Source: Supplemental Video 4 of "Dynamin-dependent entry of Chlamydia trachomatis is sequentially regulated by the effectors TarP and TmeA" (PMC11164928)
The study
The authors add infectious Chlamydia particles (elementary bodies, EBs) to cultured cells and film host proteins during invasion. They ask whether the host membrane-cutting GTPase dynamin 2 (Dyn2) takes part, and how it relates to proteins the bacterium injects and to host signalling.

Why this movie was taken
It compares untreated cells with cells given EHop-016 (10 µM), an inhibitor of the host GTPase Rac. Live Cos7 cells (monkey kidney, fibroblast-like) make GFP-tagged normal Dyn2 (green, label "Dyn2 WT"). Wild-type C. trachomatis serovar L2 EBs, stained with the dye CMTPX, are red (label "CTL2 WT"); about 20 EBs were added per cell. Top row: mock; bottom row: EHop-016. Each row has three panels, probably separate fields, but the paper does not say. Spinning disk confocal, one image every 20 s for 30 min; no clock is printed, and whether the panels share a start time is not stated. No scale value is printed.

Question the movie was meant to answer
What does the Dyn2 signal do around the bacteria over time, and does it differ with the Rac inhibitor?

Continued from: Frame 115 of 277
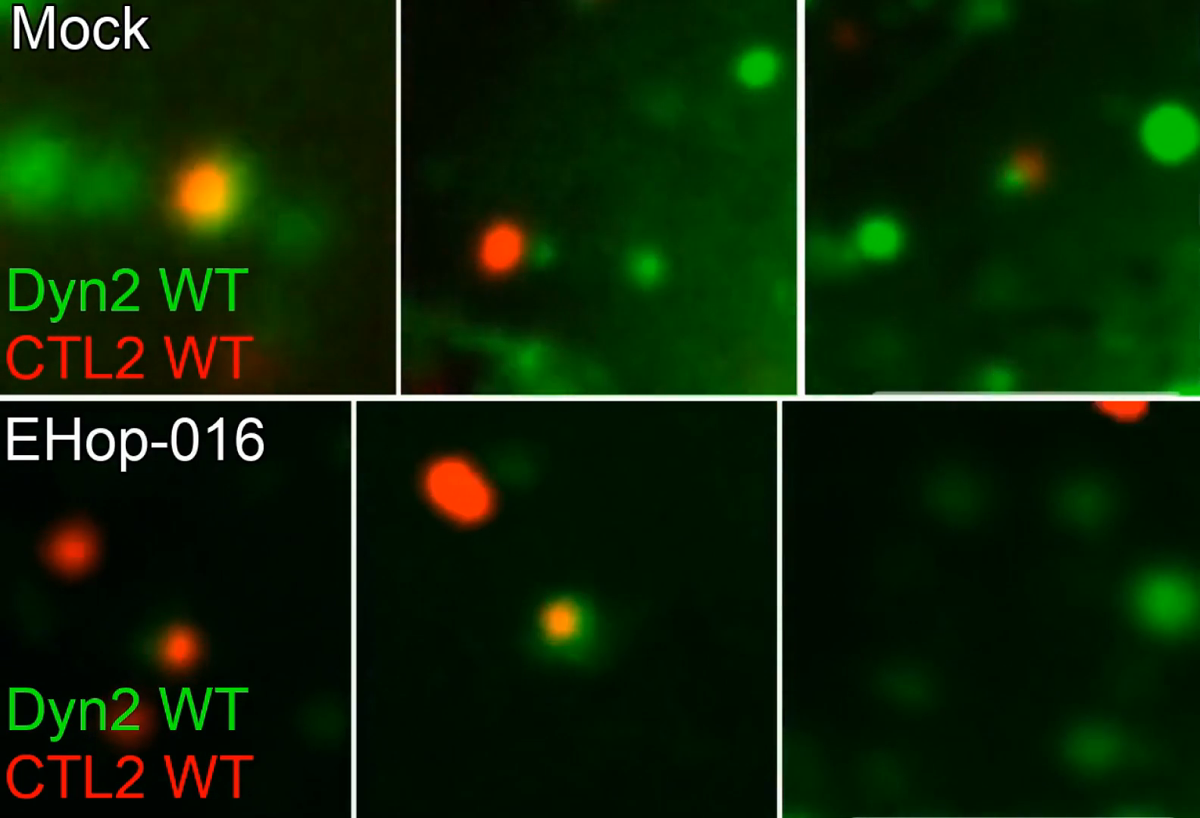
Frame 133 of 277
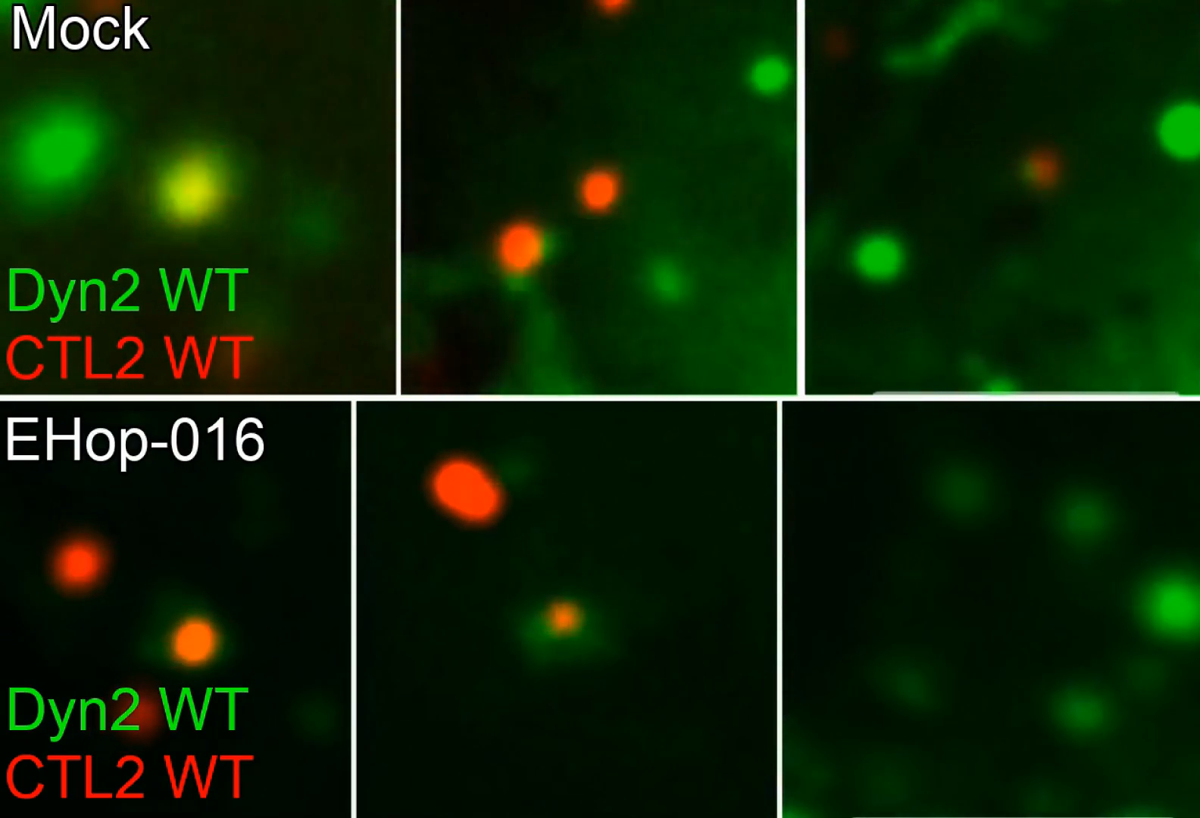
Dyn2 builds into a bright coat over the EB in the first mock field and stays there, so this gathering outlasts the first one in the third field. Within about 40 s Dyn2 covers the EB and bulges to one side, and the coat then holds near its maximum for more than a minute. In the last step the bulge shrinks and CTL2 starts to dim, while Dyn2 over the EB and the neighbouring Dyn2 patch stay bright. The display is close to saturation there, so small losses could be hidden. In the third field, the Dyn2 remnant has nearly gone but the EB persists.

In the middle mock field, a small Dyn2 spot closes up against the large CTL2 body, brightens and begins to overlap it as a Dyn2-rich membrane edge reshapes below. A second EB has just arrived, bare.

Under EHop-016, Dyn2 at one long-attached EB in the first field rises about fivefold in under two minutes, first as a one-sided haze and then over the EB, while its neighbour gains none. In the second field the halo peaks, then fades by about a third and spreads. Recruitment thus still occurs, but so far reaches only about a third to a half of the mock coat in display brightness; low GFP-Dyn2 there could exaggerate this difference.

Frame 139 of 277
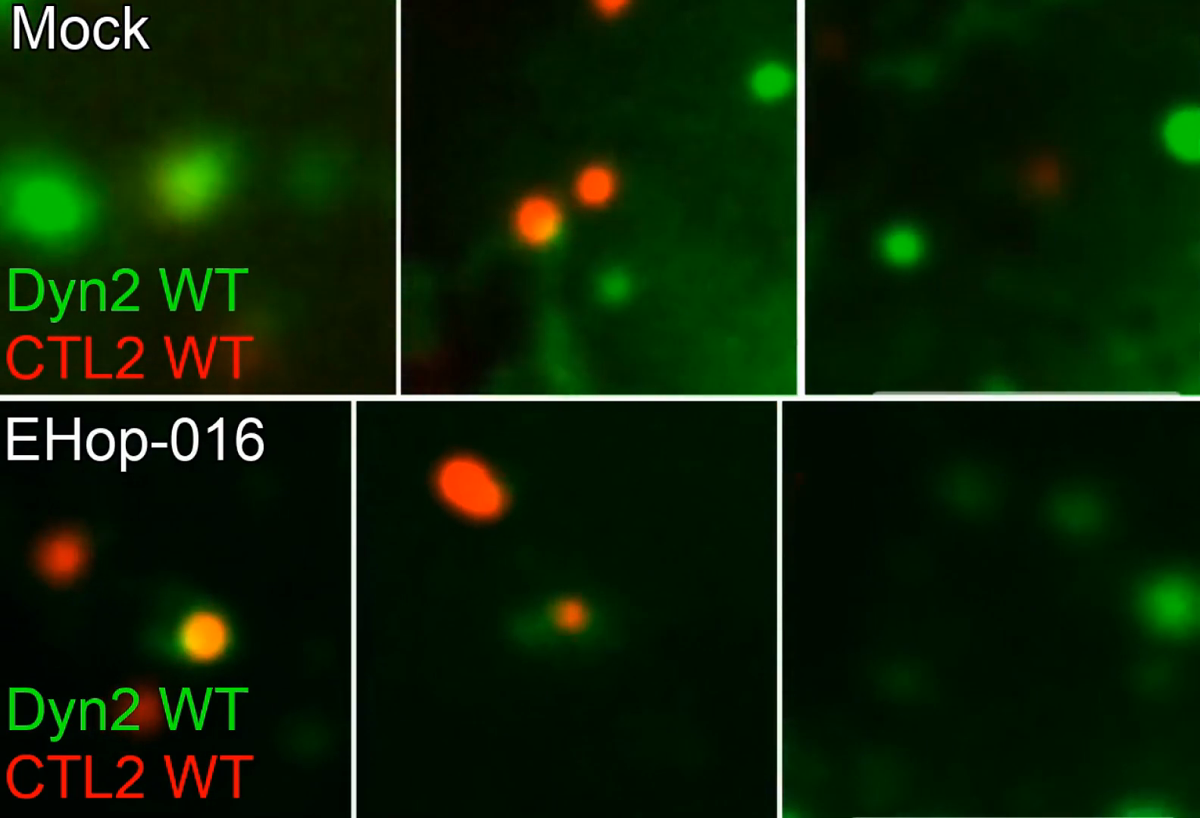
The EB in the first mock field now loses most of its CTL2 signal beneath a Dyn2 coat that stays bright. CTL2 falls by more than half in about 40 s while Dyn2 over the EB barely changes, so the field as a whole has not lost focus. The EB may be sinking below Dyn2-rich membrane; in other work, loss of EB signal is used to time uptake [PMC12203932], but a small focus shift or brief masking could do the same here.

Dyn2 is also still accumulating at the long-attached EB in the first inhibitor field, so EHop-016 has not prevented a growing response there. Over about a minute the overlap roughly doubles and a Dyn2 rim forms on one side, while the neighbouring EB dims without gaining any. Recruitment thus depends on the individual EB, and my view that inhibitor sites are weak may not hold for this one. It could reflect incomplete Rac inhibition or a route that avoids Vav: in other work TarP binds two Rac exchange factors, Sos1 and Vav2, that partly replace each other [PMC2279300]. In the second inhibitor field the halo shrinks to one side as the EB persists.

In the middle mock field, Dyn2 overlaps the edge of the large CTL2 body more as the body moves toward the second, still bare EB. In the third, the Dyn2 remnant is gone and the EB dims, but nearby Dyn2 structures also weaken, so focus loss is likely.

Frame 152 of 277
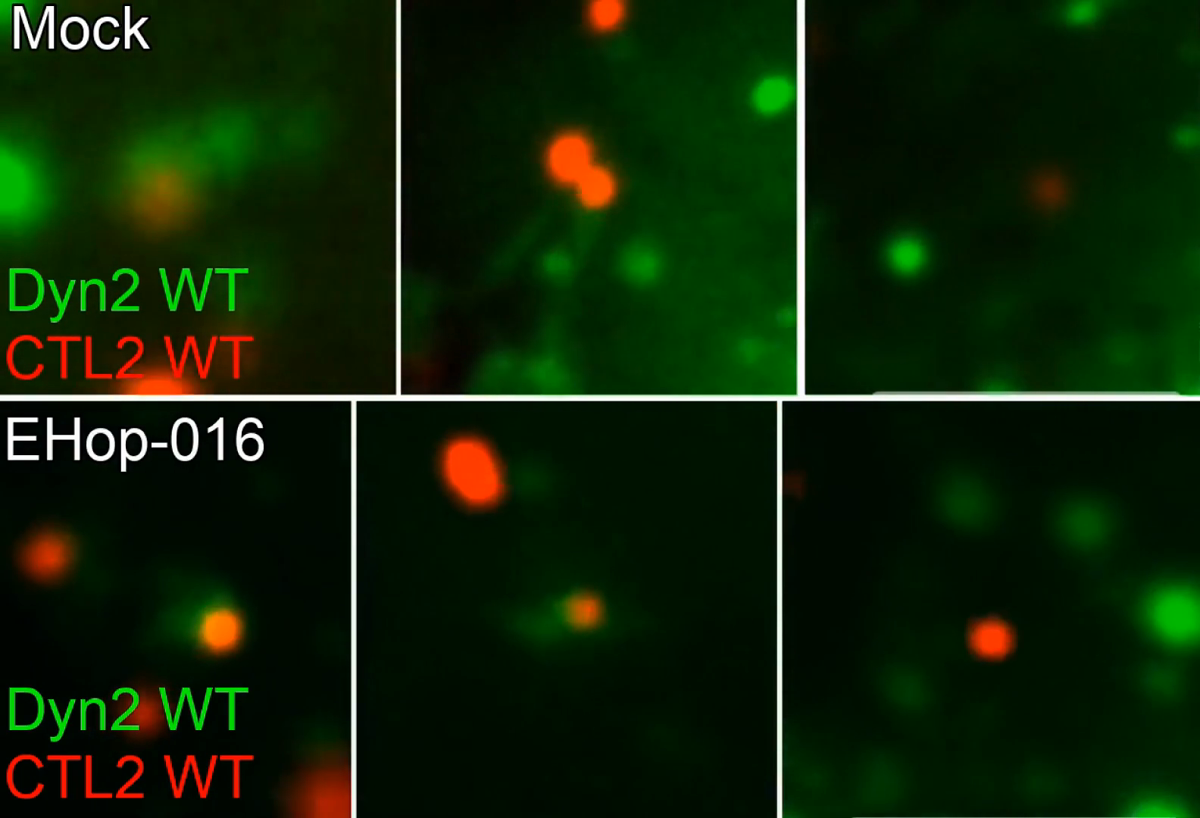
Dyn2 is now dispersing from EBs in both treatments, so its release, like its gathering, can occur with EHop-016 present. In the first mock field, after about three minutes as a coat, Dyn2 gathers to one side of the EB, then stretches into a diffuse patch and fades over about 40 s. The EB's CTL2 signal partly returns beside it, so its earlier loss was not final and need not have been uptake. Dyn2 is probably coming off, or moving away with, remodelled membrane.

In the first inhibitor field, Dyn2 reaches its peak and then falls to about half while the EB persists, keeping clear overlap on the side facing the neighbouring EB. This resembles the mock transients, although Rac inhibition may be incomplete. The second inhibitor site changes little.

In the middle mock field, the large CTL2 body meets the second EB and leaves its Dyn2 spot behind, so that overlap was brief contact or passing recruitment. Thin Dyn2-bearing strands near the pair may be membrane processes. A new EB in the third inhibitor field is still bare.

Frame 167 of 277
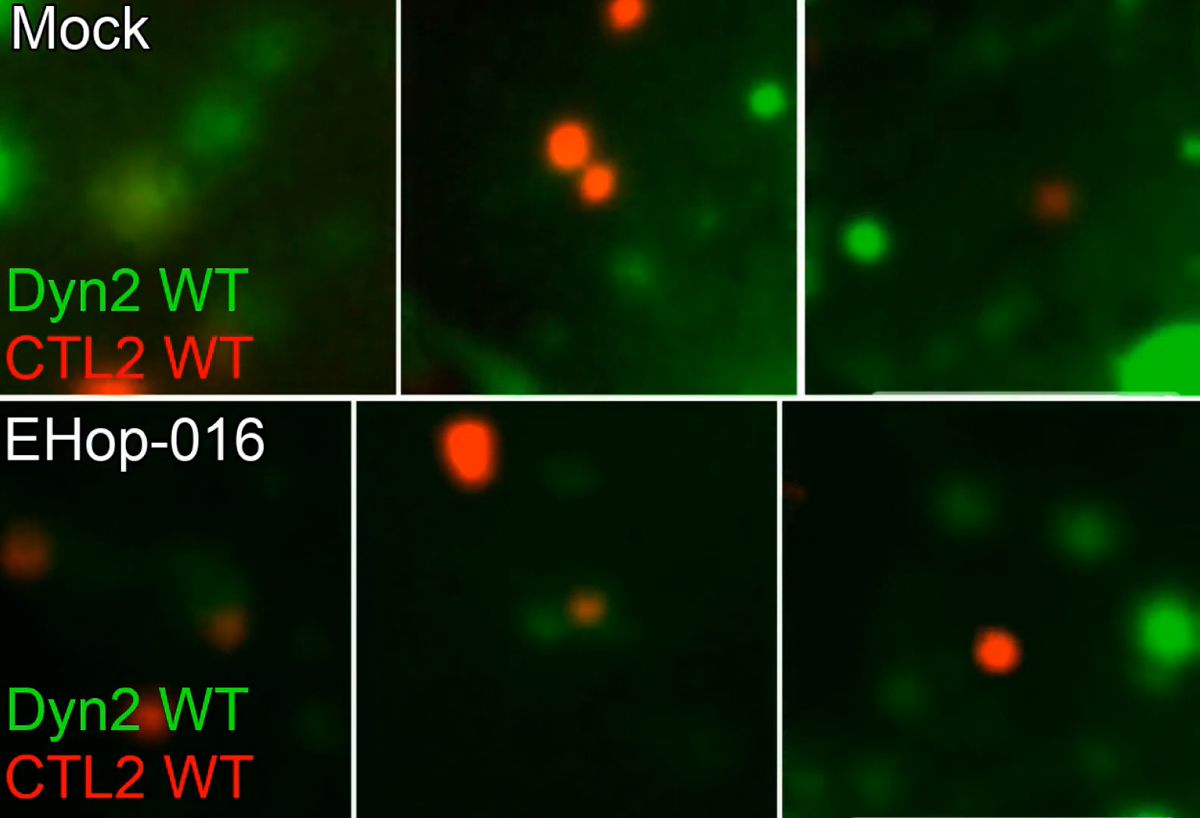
Dyn2 is still being redistributed at the first mock EB, so its release there is not one clean step. The patch beside the EB brightens again for about 40 s, then breaks into a chain: one part moves away, while a weaker, diffuse part ends up over the dimming EB. I therefore called the fade too early; Dyn2-rich membrane is probably still moving around this site, and the blurring prevents any claim of uptake.

Under EHop-016, the responding EB in the first field loses most of its remaining Dyn2 in about 80 s, roughly half of it in one 20 s step. Some of it spreads into a faint, broad strand reaching back toward the neighbouring EB, as if the Dyn2-bearing membrane were loosening and not simply fading. CTL2 of both EBs also dims, including the one that never gained Dyn2, so focus loss contributes. In the second field, the halo condenses into a small Dyn2 spot beside the EB, then weakens. The EB in the third stays bare.

In the middle mock field, the Dyn2-bearing strands disappear as the cell edge reshapes, without lasting recruitment to either CTL2 body. A huge Dyn2 body enters the third mock field, far from its bare EB, so it is unlikely to be a response to that EB.

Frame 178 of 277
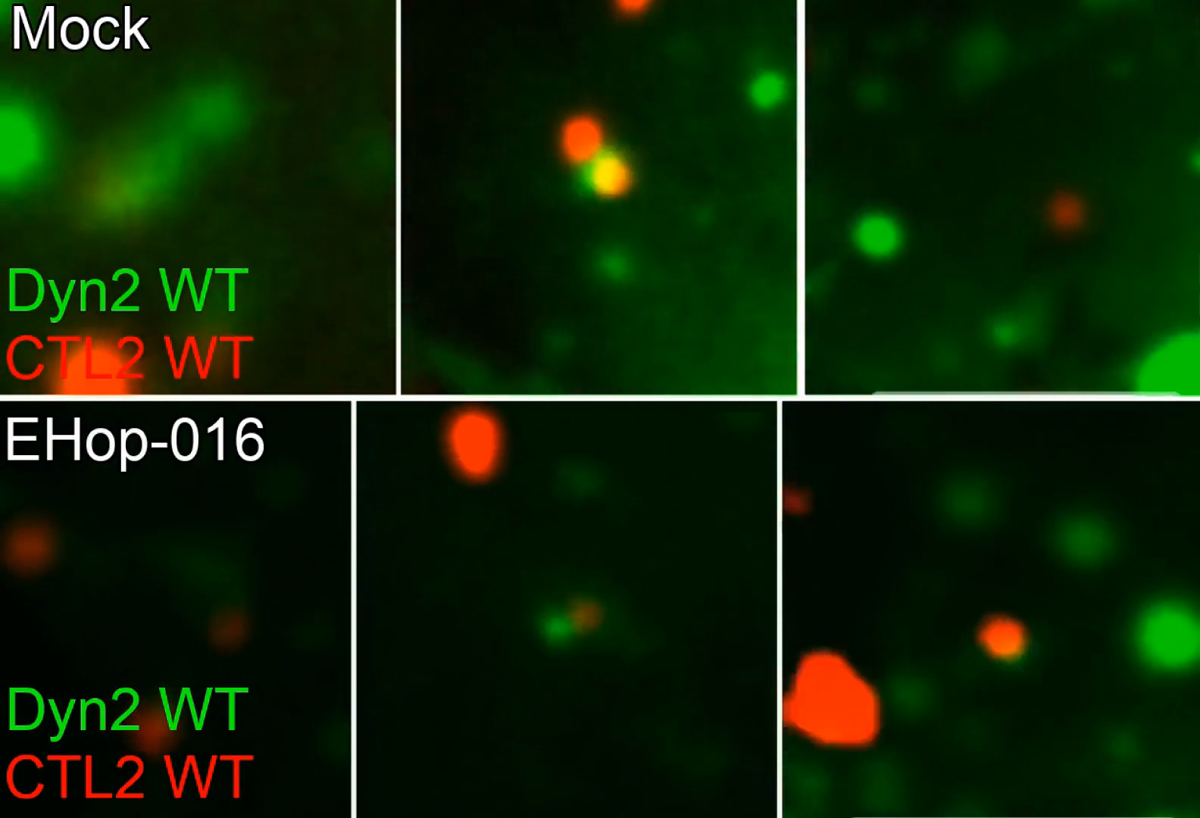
Dyn2 is gathering abruptly at the second EB in the middle mock field, about as fast as it did at the first mock EB. The EB stayed bare for more than four minutes after arriving; Dyn2 then appears on its edge and, one 20 s step later, covers it and bulges to one side. The nearby Dyn2 spot stays close to its place, so this is probably new local recruitment, not docking of that body. The larger CTL2 body touching the EB gains none, so the trigger acts very locally, plausibly through that EB's own effectors.

Under EHop-016, the third field's EB gains a faint Dyn2 edge in the last step, about three minutes after arriving. That lag is no longer than in mock cells, so Rac inhibition does not visibly delay the start here, although the gathering is much weaker so far. In the second field, the Dyn2 spot I described as weakening re-brightens beside the EB as its CTL2 dims.

In the first mock field, Dyn2 reconnects into a streak from the EB to the neighbouring patch, but brightening nearby suggests a focus contribution.

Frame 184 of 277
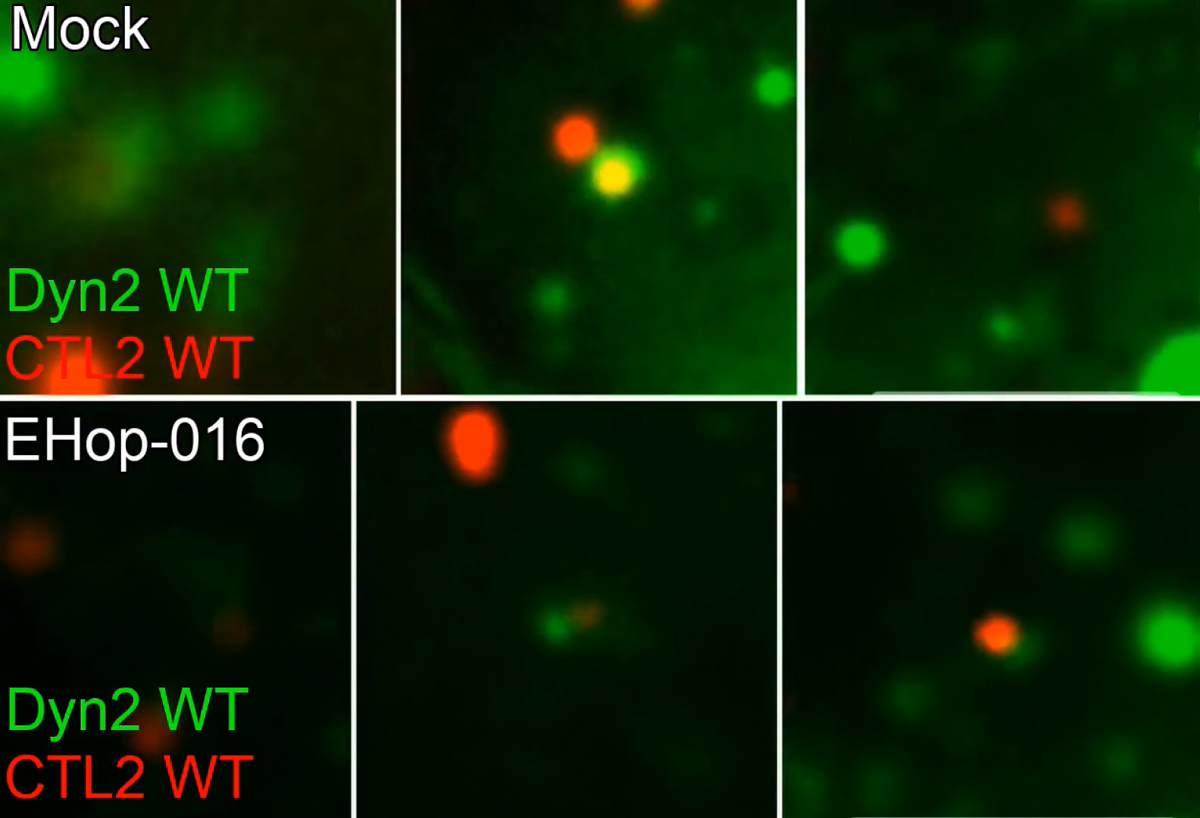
Dyn2 now surrounds the second EB in the middle mock field instead of flanking it, so recruitment has progressed from a lopsided bulge to a full coat. Over two 20 s steps, Dyn2 shifts from one side to the other, then forms a halo around an evenly Dyn2-rich EB. The touching CTL2 body still gains none, and the separate Dyn2 spot drifts away, which supports local recruitment over docking. The halo probably marks Dyn2 on membrane and actin wrapping the EB; blur makes it look larger than a scission collar would, and closure cannot be judged.

Under EHop-016, the third field's EB stays mostly uncoated: its Dyn2 edge becomes a faint patch just off one side and does not spread. The second field's one-sided spot also persists without enclosing its EB. Rac inhibition may therefore limit the spread of Dyn2 more than its first arrival, though GFP-Dyn2 levels differ.

In the first mock field, the streak breaks again, leaving diffuse Dyn2 beside the blurred EB.

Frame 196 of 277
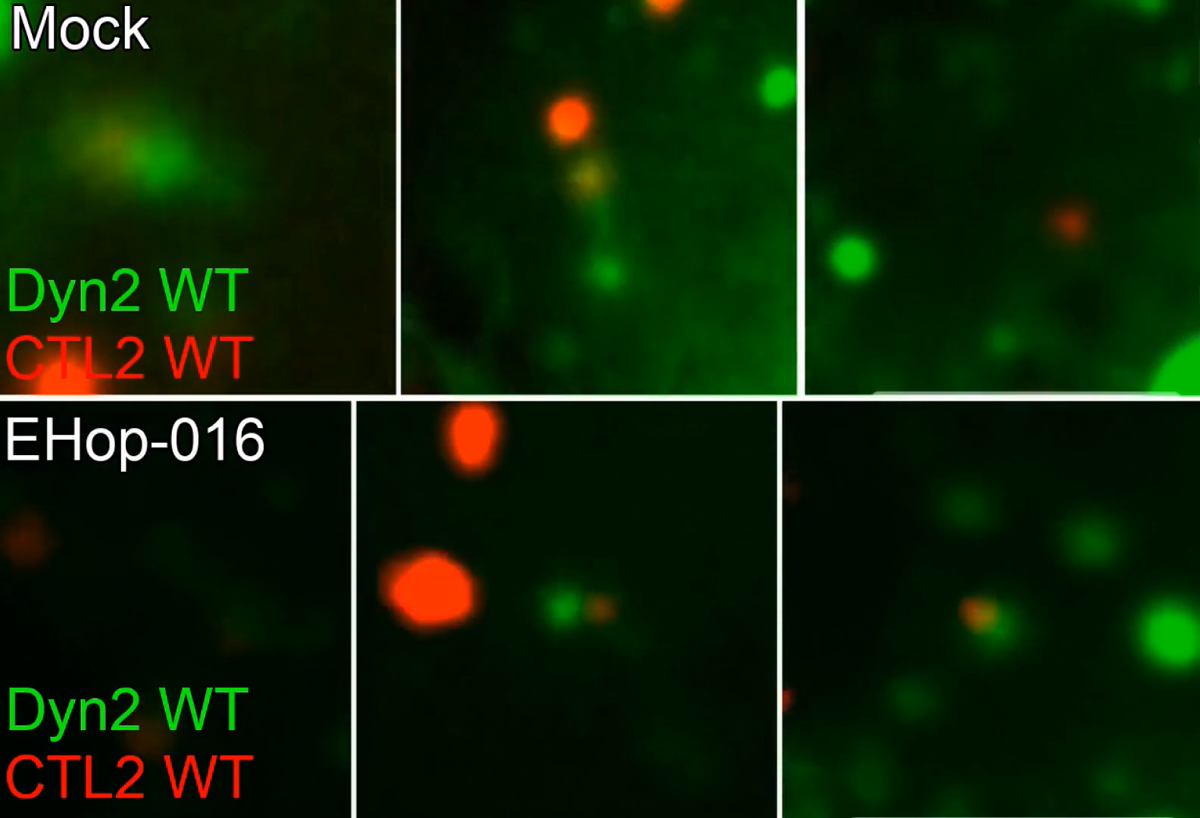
Dyn2 is coming off the second EB in the middle mock field, whose full coat lasted about a minute. In one 20 s step the coat loses more than half its Dyn2 and a compact Dyn2 spot lies beside the EB. This could be Dyn2 budding off the site. However, the older drifting spot has gone from its place and matches this one in size and brightness, so it may have swung back to the EB. The spot then moves away, joined to the EB by a faint strand, which suggests a real membrane link whichever origin is right. The EB separates from the larger CTL2 body and loses most of its CTL2 signal in one step while that body stays bright, so it may be moving out of plane, possibly inward; uptake remains unproven.

Under EHop-016, the third field's Dyn2 patch more than doubles and overlaps one side of its dimming EB, which weakens my suggestion that Rac inhibition limits Dyn2 spread. It still does not enclose the EB. In the second field, Dyn2 briefly splits into two lobes, then condenses into one spot beside the EB.

In the first mock field, Dyn2 regathers into a compact patch against the blurred EB, so activity there is prolonged.

